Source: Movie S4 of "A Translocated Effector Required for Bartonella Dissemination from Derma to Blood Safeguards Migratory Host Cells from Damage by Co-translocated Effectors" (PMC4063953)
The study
Bartonella bacteria inject a set of effector proteins (Beps) into host cells through a type IV secretion system. The authors study how individual Beps, alone and together, act on host cells, using human umbilical vein endothelial cells (HUVECs), dendritic cells and infected rats.

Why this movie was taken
To look at two B. henselae effectors made by the host cells themselves, through lentiviral transduction, rather than delivered by bacteria. Live imaging on an automated ImageXpress Micro microscope. Top row: GFP-BepE with mCherry-BepC. Bottom row: plain GFP with mCherry-BepC. Left panels are colour merges (green, GFP-BepE or GFP; red, mCherry-BepC; yellow, both); right panels show the mCherry-BepC channel alone in grey. Expression differs between cells. Scale bar 50 µm. 53 frames. The clock starts at 00:00, but the last frame reads -00:40, so it looks unreliable; the methods give 10 min between images for time-lapse of infected cells, and it is unsure whether this applies here.

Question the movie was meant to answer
How do the shape and behaviour of cells expressing BepC compare over time when they also express BepE or only GFP?

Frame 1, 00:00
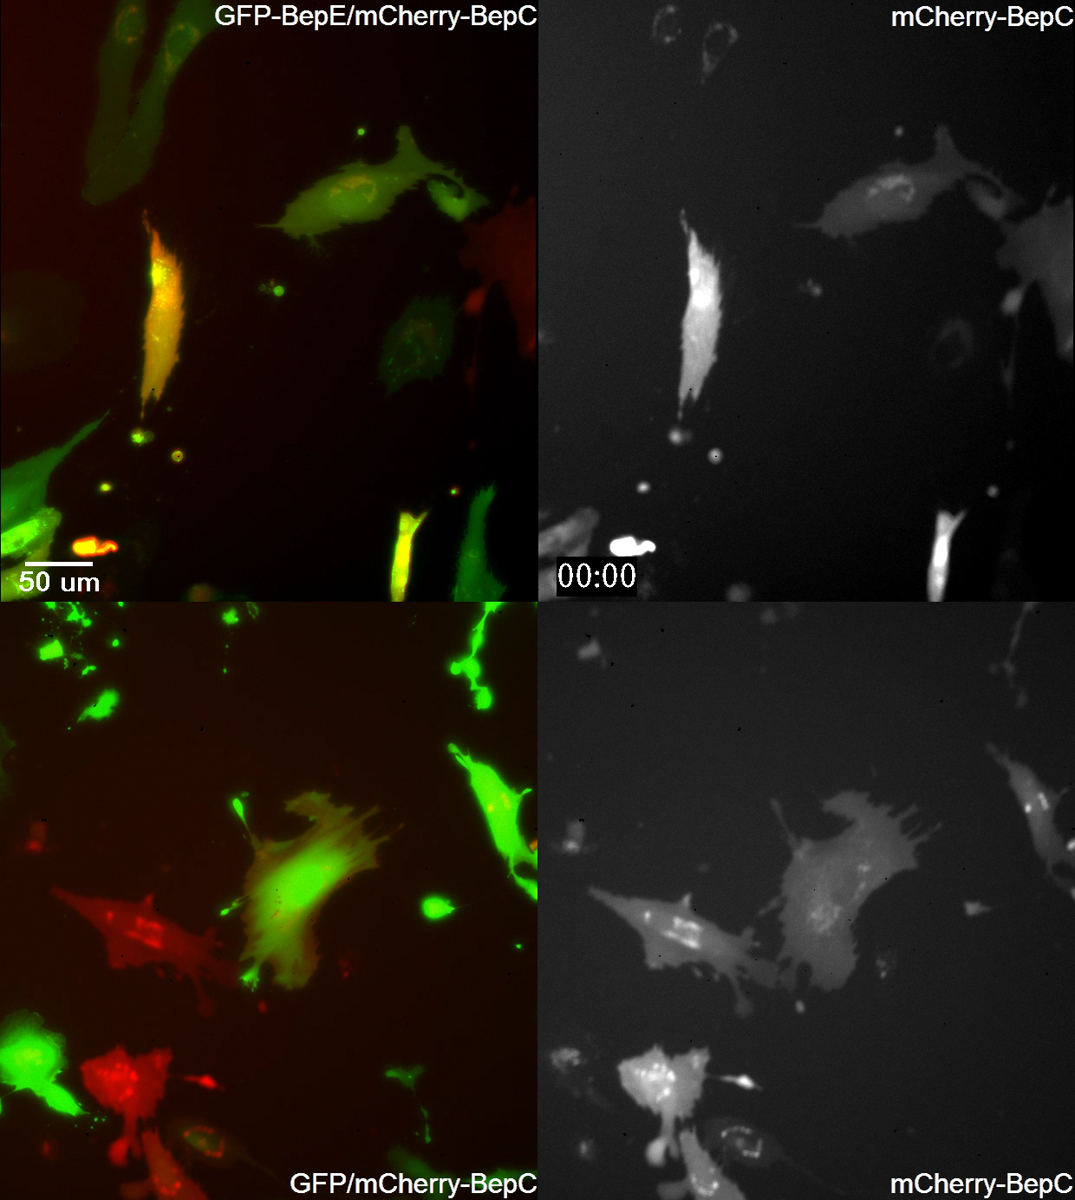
These are endothelial cells (HUVECs) making the *Bartonella* effectors themselves, so the effectors can be studied without bacteria or the rest of the injected set. A crawling endothelial cell normally pushes out an actin-driven front, contracts its body through RhoA and myosin, and releases its adhesions at the rear so that its tail follows. Other work links BepC to GEF-H1, a RhoA activator, and to stress fibres; excess contraction with poor rear release would be expected to stretch cells into tethers and perhaps tear them. The experiment asks whether BepE changes that outcome compared with GFP alone.

The rows already differ. In the GFP control, the large co-expressing cell is spread with a ragged edge and thin, bulb-tipped processes, probably retraction tails still anchored to the substrate. Around it lie GFP-filled pieces and a beaded strand, suggesting that cells broke up before filming began. With BepE, most co-expressing cells are coherent, spindle-shaped or elongated, though spiky edges and some small fragments occur here too. mCherry-BepC fills the cytoplasm and also gathers in spots near the nucleus, perhaps on endomembranes. Expression varies widely, so dose may account for some differences, and one frame cannot show how the fragments arose.

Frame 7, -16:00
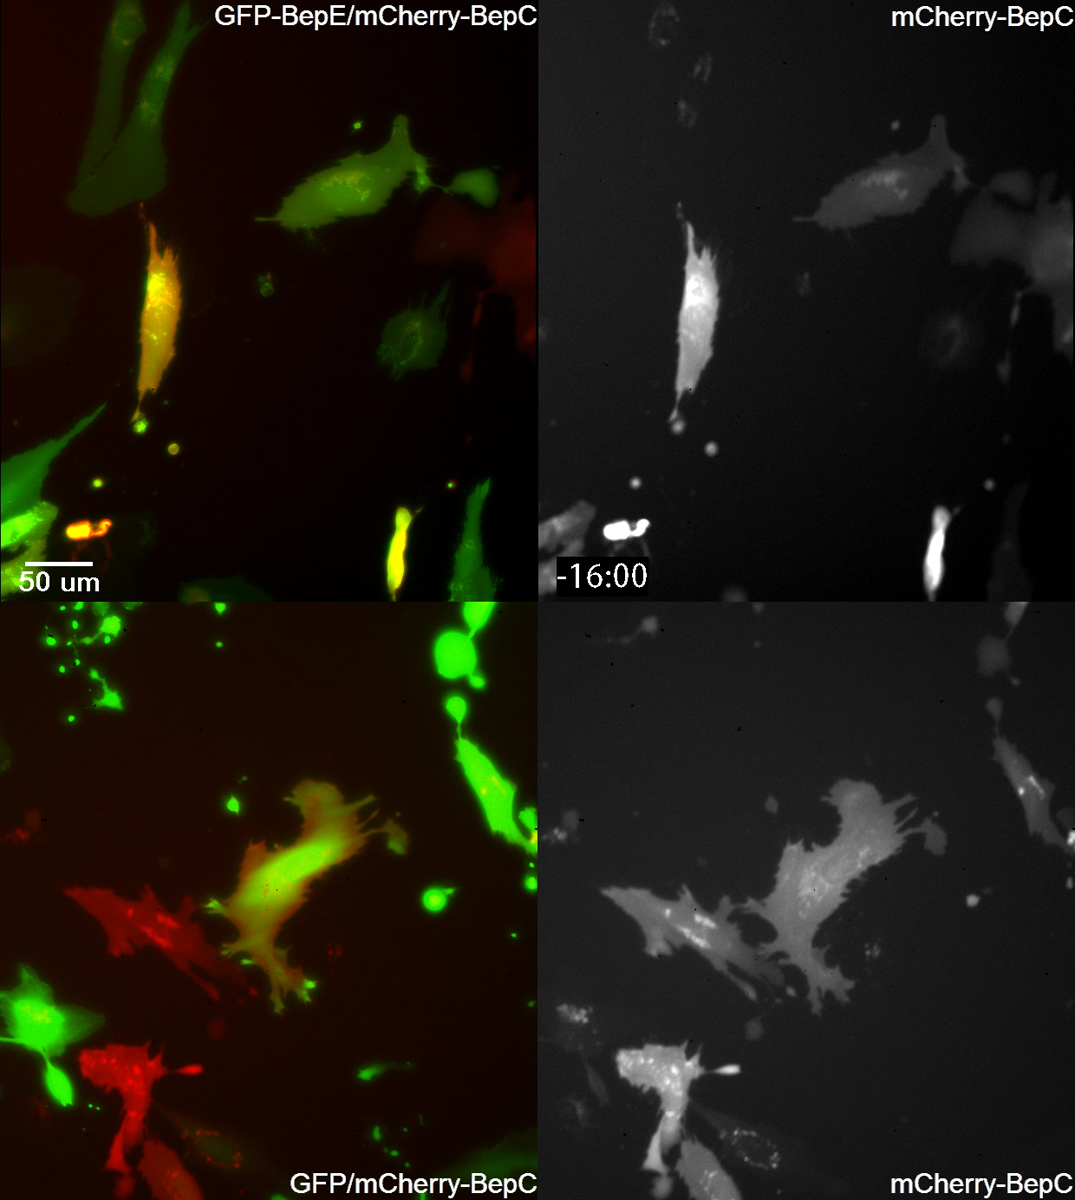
In the GFP control, the large BepC cell keeps crawling at its edges but does not bring its tails home. The neck of its upper bulb-tipped process thins and parts early on, leaving a separate GFP-filled piece on the substrate. The body then narrows and its lower end draws out into branched, bulb-tipped arms, while a new lobe spreads from the opposite end on a thin stalk. Lobes still protrude, so actin assembly works; the likely fault is contraction against adhesions that fail to release, since other work finds that BepC stabilises focal adhesions (PMC7842913). Nearby pieces keep GFP and still change shape, suggesting resealed, active cytoplasm, and the neighbouring spindle cell's tip has become a necked bulb.

With BepE, the large BepC-rich spindle cell barely changes and stays whole, and a BepE cell with only faint BepC carries its nucleus a few tens of micrometres toward it. Protection is not complete, though: the weaker co-expressing cell's side lobe now hangs by a narrow bridge, still attached.

The clock seems to count up to zero in 20-minute steps, so about two hours have probably passed.

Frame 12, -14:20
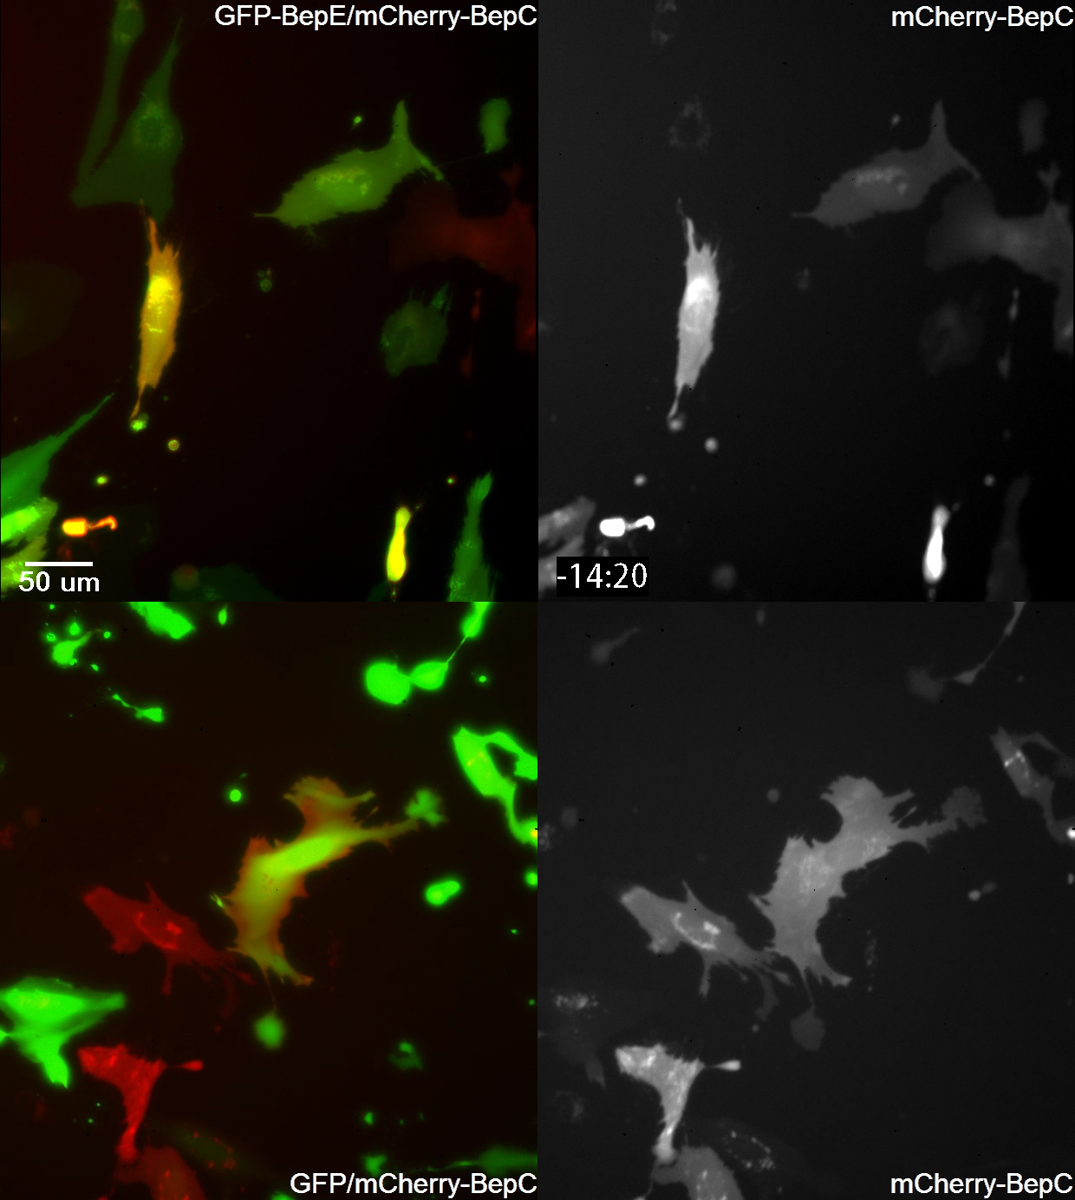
Over these 100 minutes the control BepC cell turns its branched lower arm into a tether. One tip swells while the cell edge pulls back from it, leaving a GFP-filled bulb on a thread that thins but is still visible. This sequence supports retraction against adhesions that do not let go. On the opposite side, the stalked lobe's connection thickens into a long arm as its end spreads, probably because actin-driven protrusion there draws cytoplasm outward, so the cell is being stretched both ways.

Necks are not always a step toward breakage: the neighbouring spindle cell's necked bulb rejoins the body, and a new lobe grows out and curls from that end.

With BepE, the weaker co-expressing cell is losing its side lobe. The lobe, which holds both proteins, moves off under its own activity and draws the bridge out into a faint thread about 30 µm long, still joining the two at the end. The large spindle cell stays whole and an adjacent BepE cell with faint BepC crawls up to it, so BepE co-expression allows movement but does not prevent every tether; dose or the BepE-to-BepC ratio may matter.

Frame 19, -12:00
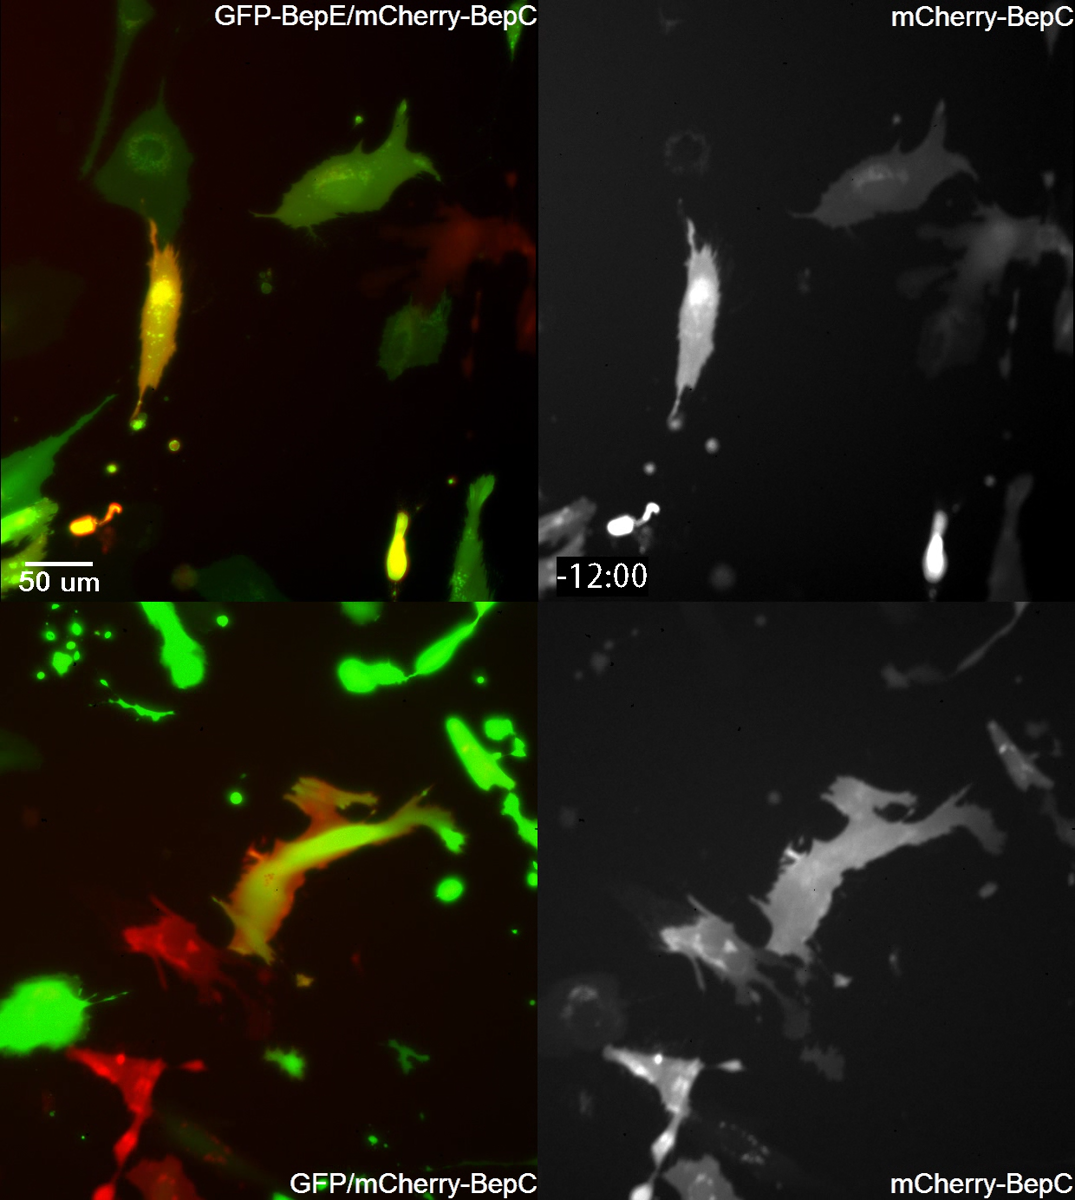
The control BepC cell now completes a break. Its lower tether parts early in the interval, its remnant draws back toward the bulb, and the freed bulb stays near where it was anchored, still holding GFP and BepC and changing from round to spiky, so actin probably still works in it without the cell body. The cell then leaves a second, smaller piece at the same end. Its opposite arm thickens and bends into a new lobe, so protrusion continues while the rear is lost piecemeal. Nearby, one cell with strong BepC and little GFP draws its tail into beads on a thread, as expected when tension thins a membrane tube. Another pulls in one side and leaves spikes, probably retraction fibres, and behind them a faint BepC-positive footprint on the ground it vacated.

With BepE, the large spindle cell and the weaker co-expressing cell's body hold their shape, although the latter's lobe moves to the field edge, trailing a faint strand. The most BepC-bright cell contracts into a pear shape without tearing. A dim BepC cell with no obvious BepE changes from a smooth edge to ragged fingers in the same field. That is a useful internal comparison favouring protection by BepE, but it is one cell.

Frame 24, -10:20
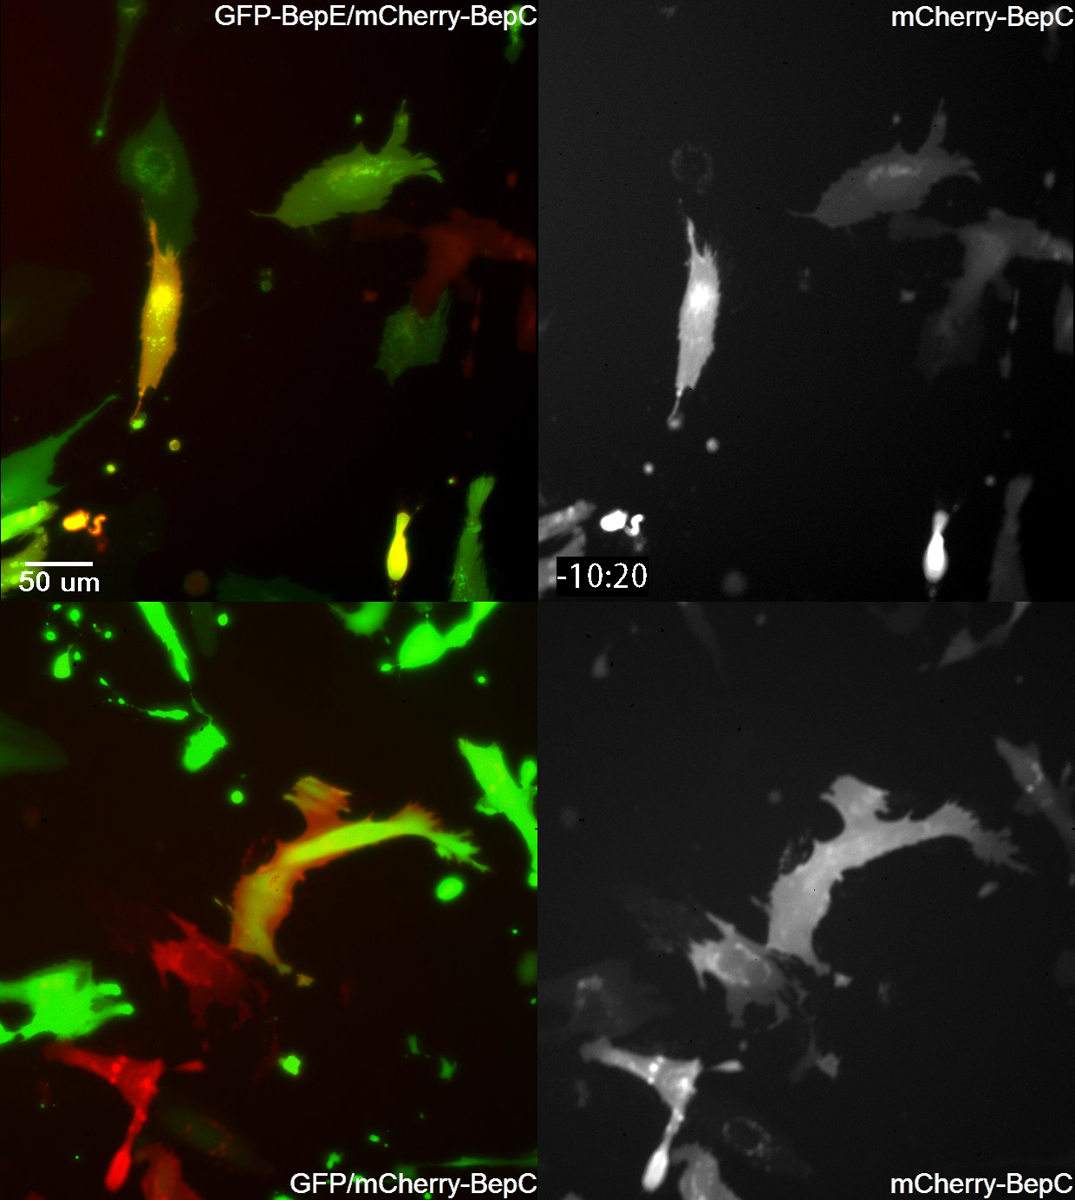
The control BepC cell nearly loses another lobe but keeps it: the end of its long arm thins to a narrow bridge, then refills and spreads into fingers by the end. Protrusion probably pulled cytoplasm back through the neck, so narrowing remains reversible until the tube parts. Likewise, the tail beads of the strongly BepC-positive neighbour merge into one terminal bulb instead of pinching off. A strongly GFP-positive cell above pushes out a lobe that spreads while its stalk thins to a thread. BepC is barely detectable there, so either very little suffices or high GFP expression or culture stress contributes; this weakens attribution of every tether to BepC.

The clearest break comes in the other field, in the dim BepC cell without obvious BepE. One of its fingers thins at the base and loses its end at about -11:00; the piece then shrinks to a compact drop. A second finger narrows behind its broad tip but refills. Close by, a BepE cell with faint BepC draws in a broad corner without leaving a visible piece, and its neighbour pulls in a long tail with GFP-BepE bright at the tip, both consistent with working rear release. The large BepE/BepC spindle cell again holds its shape.

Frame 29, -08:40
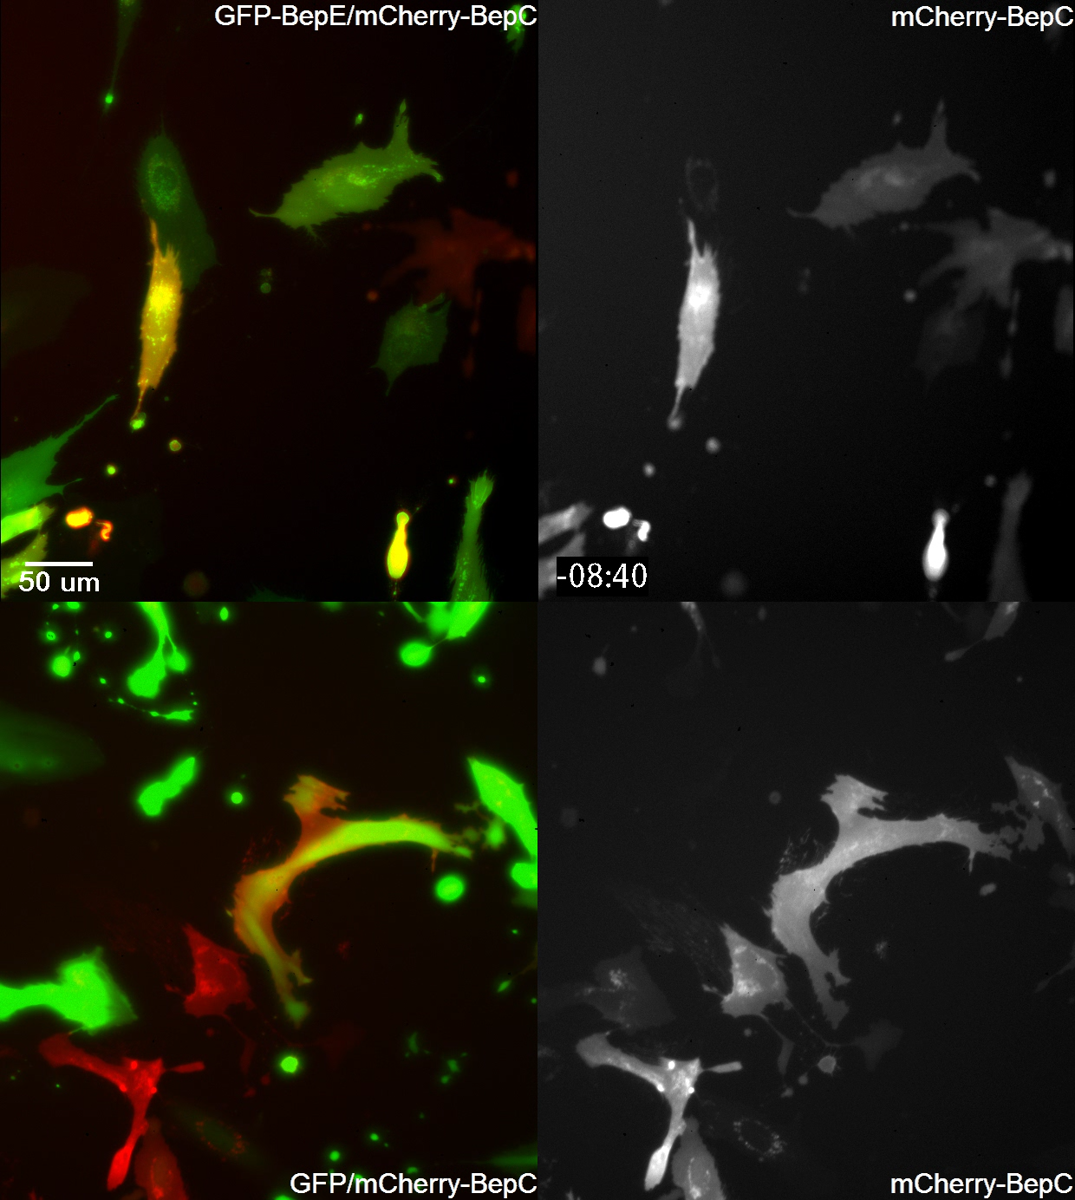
The break foreseen in the GFP control happens early on: the thread to the lobe of the strongly GFP-positive cell parts, and the freed piece elongates and pinches into a dumbbell shape, so its cytoskeleton probably still works. The parent then pushes out two more lobes on narrowing stalks, so protrusion outpacing body advance recurs in one cell. Because BepC is barely detectable there, this still cannot be pinned on BepC alone.

The large control BepC cell reverses its emphasis: fingers on its long arm draw in, while the opposite end extends a new arm and the body narrows. The new arm grows over the small piece shed there earlier, which becomes continuous with it in outline; it may have been taken back, though overlap would look the same. Ragged pieces lie beyond the long arm, but they may belong to its neighbour. A nearby BepC-rich cell contracts into a compact polygon and leaves long threads and small pieces, fitting strong contraction with poor release.

With BepE, the large spindle cell barely changes, while the BepE cell with faint BepC slides past it and shortens its rear to a point. The dim BepC cell without obvious BepE becomes star-shaped instead, and its long arm thins into a row of beads as it withdraws.

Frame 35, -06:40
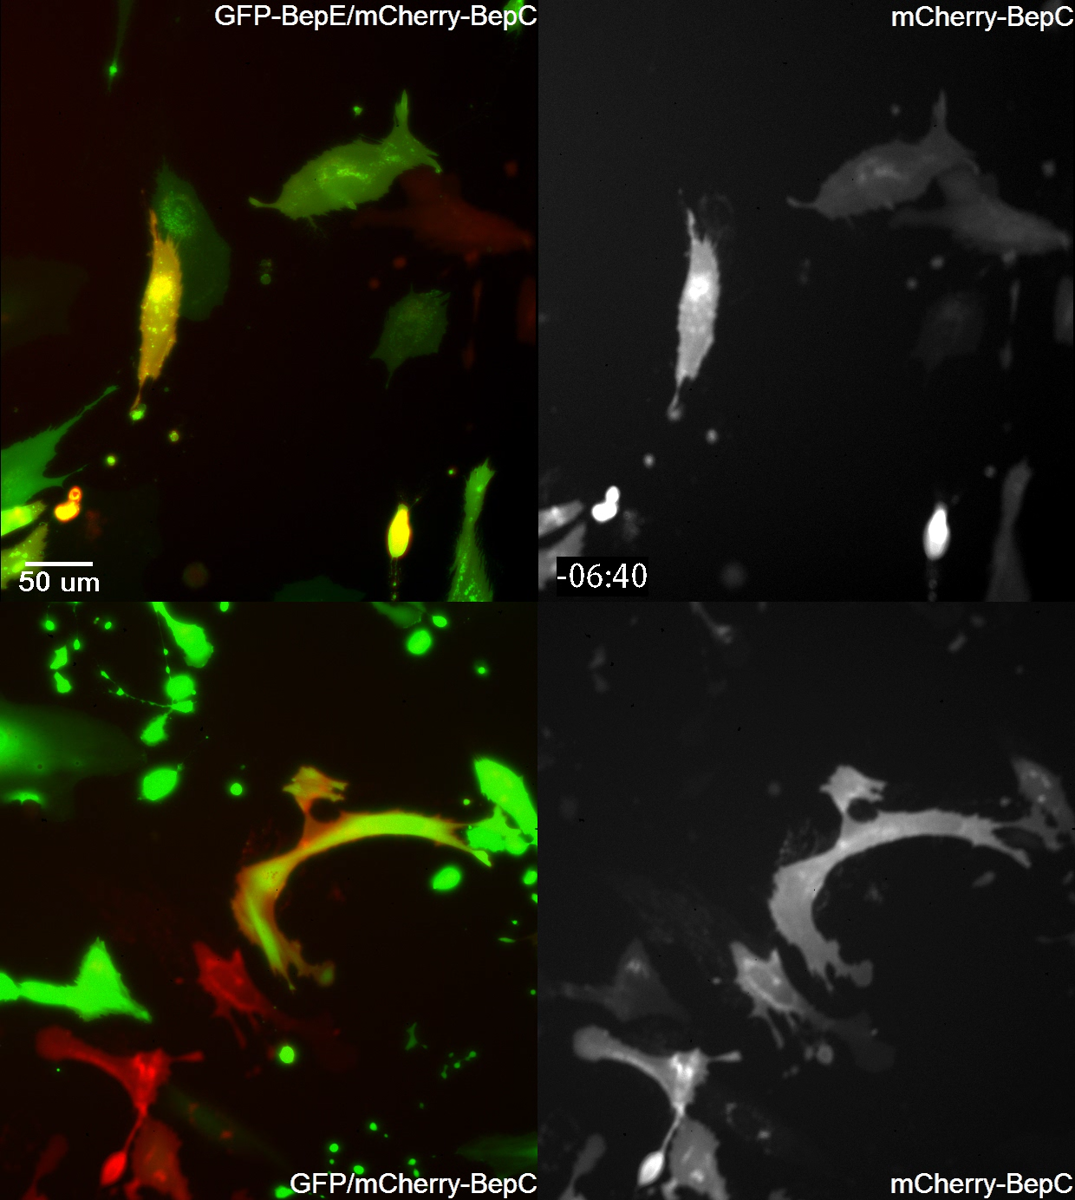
The tearing in the GFP control continues in the strongly GFP-positive cell. One lobe spreads at its far end while its stalk thins to a thread, and in the last frames the thread turns into beads. That is how a membrane tube fails once too little cytoplasm supports it, though a fine link may remain. The lobe then pushes out a further piece on a narrow neck, so it stays active while almost cut off. The earlier dumbbell-shaped fragment rounds into one compact body, so that pinch was reversible.

A BepC-rich control cell with little visible GFP draws its lower limb into a bulb on a thread, this time with BepC clearly present. The large BepC cell stays whole, but its side lobe's neck narrows and its lower arm bends into a hooked lobe.

In the other field, the dim BepC cell without obvious BepE tears again. A finger reaches out to the drop it shed earlier, thins into beads by -07:40 and parts, so that two drops lie beside the cell while its body gathers into a smoother, elongated shape. The large BepE/BepC spindle cell barely changes, and the BepE cell with faint BepC crawls alongside it with no visible break. The most BepC-bright cell shortens from about 50 to 38 µm, so BepE has not abolished contraction.

